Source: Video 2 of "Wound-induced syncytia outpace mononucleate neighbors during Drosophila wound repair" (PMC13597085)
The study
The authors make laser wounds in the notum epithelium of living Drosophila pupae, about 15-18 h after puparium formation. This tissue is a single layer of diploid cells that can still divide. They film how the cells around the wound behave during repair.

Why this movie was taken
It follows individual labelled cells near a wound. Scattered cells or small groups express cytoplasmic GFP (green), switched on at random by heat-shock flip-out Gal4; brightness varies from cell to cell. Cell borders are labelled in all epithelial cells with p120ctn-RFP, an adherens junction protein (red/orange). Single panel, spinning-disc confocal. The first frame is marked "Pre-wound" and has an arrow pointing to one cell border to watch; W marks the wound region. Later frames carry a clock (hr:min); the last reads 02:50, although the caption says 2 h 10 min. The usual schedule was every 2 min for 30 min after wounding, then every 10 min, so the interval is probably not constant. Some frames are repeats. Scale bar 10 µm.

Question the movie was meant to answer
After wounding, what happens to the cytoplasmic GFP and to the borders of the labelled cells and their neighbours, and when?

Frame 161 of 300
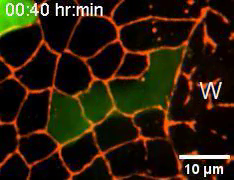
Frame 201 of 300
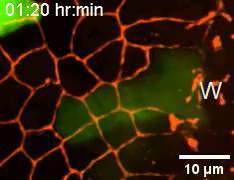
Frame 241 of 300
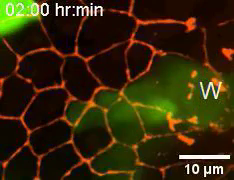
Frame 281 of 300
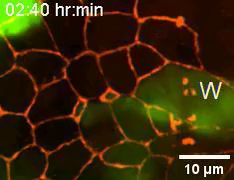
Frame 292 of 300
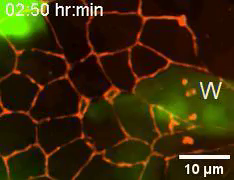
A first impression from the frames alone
Two labelled cells shrink to tiny p120ctn rings, without losing their outlines, as GFP appears under adjacent cells. Seen: both apices shrink from about 90-100 min and end as small dense p120ctn rings, separated by new contact between the cells above and below. GFP becomes prominent below them, with soft edges in a never-labelled cell and even filling in a formerly labelled one. Unlike the arrowed pair, no shared border simply disappears. Inference: this may be a second way to join a syncytium, in which a cell empties through lateral openings while its apex collapses. Delamination with a body displaced under its neighbours would look similar from above.

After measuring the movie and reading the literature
Two wound-side cells shrink away by fusing
Two cells behind a wound-edge syncytium shrink at their top surface from about 65 and 40 square micrometres to tiny rings of about 4 within three hours, an event the source paper already names "apical shrinking", analyses in these same cells, and attributes to cell fusion rather than expulsion.

After a laser wound in the fly pupal notum, cells near the wound merge into syncytia. The first reader noticed two labelled cells behind the central syncytium that did not lose a shared border but shrank to small p120ctn rings. What this movie cannot test comes first: it has no depth, nuclei or bleaching, so fusion of these cells is not shown by it.

The shrinkage is real in 2 of 2 cells. The left apex starts to fall at 70-80 min, from about 62 µm2 to 4.2 at 170 min; the middle one goes from about 41 to 3.6. Unlabelled neighbours enlarge slightly up to 140 min, after which I have no control. The rings remain closed and look brighter while other borders dim.

The GFP part also holds. Just below the left cell GFP is 4-8 units at 40-60 min and 28 at 80 min, while the unlabelled side above stays near zero. A weaker band was there at 30 min, so the body already leaned under its neighbour, but the rise comes with the shrinkage. It stays within about 3 µm and soft. Under the middle cell, the formerly labelled neighbour fills further across. Display scale or focus wanders, so sizes are approximate.

The reader's interpretation, a second way of joining a syncytium by emptying sideways while the apex collapses, is the paper's own. It is called apical shrinking. The Video 2 caption gives Figures 1I and 2D as the same cells, and the Figure 2D legend describes two shrinking cells, which I infer are these. According to the text, one cell's depth falls from over 8 µm to 1-2 µm as cytoplasm joins the wound-side syncytium, and 7 of 7 nuclei followed in shrinking cells joined syncytia. The Discussion suggests a pore below the junctions. I could open no figure image.

Some measurements do not help fusion. Both cells were bright before wounding, so similar GFP at 40-60 min is not proof of mixing, and late levels diverge, with the syncytium brighter than either shrinking cell. The GFP rise lies under the lower neighbours, which displacement of an intact body would also give.

Two of two cells measured in Video 3 shrink likewise; Video 1 agrees by eye; Video 6 is too short. Extrusion looks similar from above and is argued against only by the paper's depth and nuclear data. Verdict: real, correctly interpreted, already reported; low interest.

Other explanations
1. Extrusion or delamination (about 5%). For: apical constriction is how caspase-driven extrusion proceeds in the notum (PMC9233712). Against: the paper's X-Z sections and 7 of 7 nuclei. Untested in this movie.
2. Intact body displaced under neighbours without fusion (about 4%). For: the band under A is soft-edged, confined to about 3 µm and rises as A's apex shrinks, and notum cells are tilted. This may well explain the band itself. Against fusion being absent: the paper's loss of cell depth; the band also falls after 130 min, though scale drift limits that point.
3. Tracking, focus or display artefact (about 1% for the shrinkage, more for GFP levels). Against: neighbours do not shrink to 140 min; two cells in Video 3 do the same.

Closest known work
PMC13597085 (source, opened): same sample, same event, same conclusion. What is left is only my area and GFP curves.
PMC479041 (passages opened): larval puncture wounds, peripheral cells fuse with a central syncytium, with breaking membrane domains; no shrink/constrict passage returned.
PMC10943363 (passages opened): same tissue and wounds, nuclear ploidy rises and fusion is cited; no shrinking passage.
PMC9233712 (passages opened): caspase-dependent extrusion in the notum with apical constriction, but different fate and no wound.
PMC7860123 (listed in a check, not opened): adult fly wound-induced fusion and endoreplication.

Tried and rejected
My first draft said the band under A was unchanged from before shrinkage; the fixed-distance test with an opposite-side control and its images showed a clear rise at 70-80 min, so that correction was withdrawn. I also dropped similar GFP levels as evidence of early mixing, because both cells were labelled beforehand and levels diverge late. Plain watershed areas and overlap tracking in Video 3 failed on inspection. Recipient-cell quartiles after 130 min were discarded because regions merged. Total GFP accounting was not attempted (saturation, scale drift). The autophagy-syncytium search returned nothing relevant.

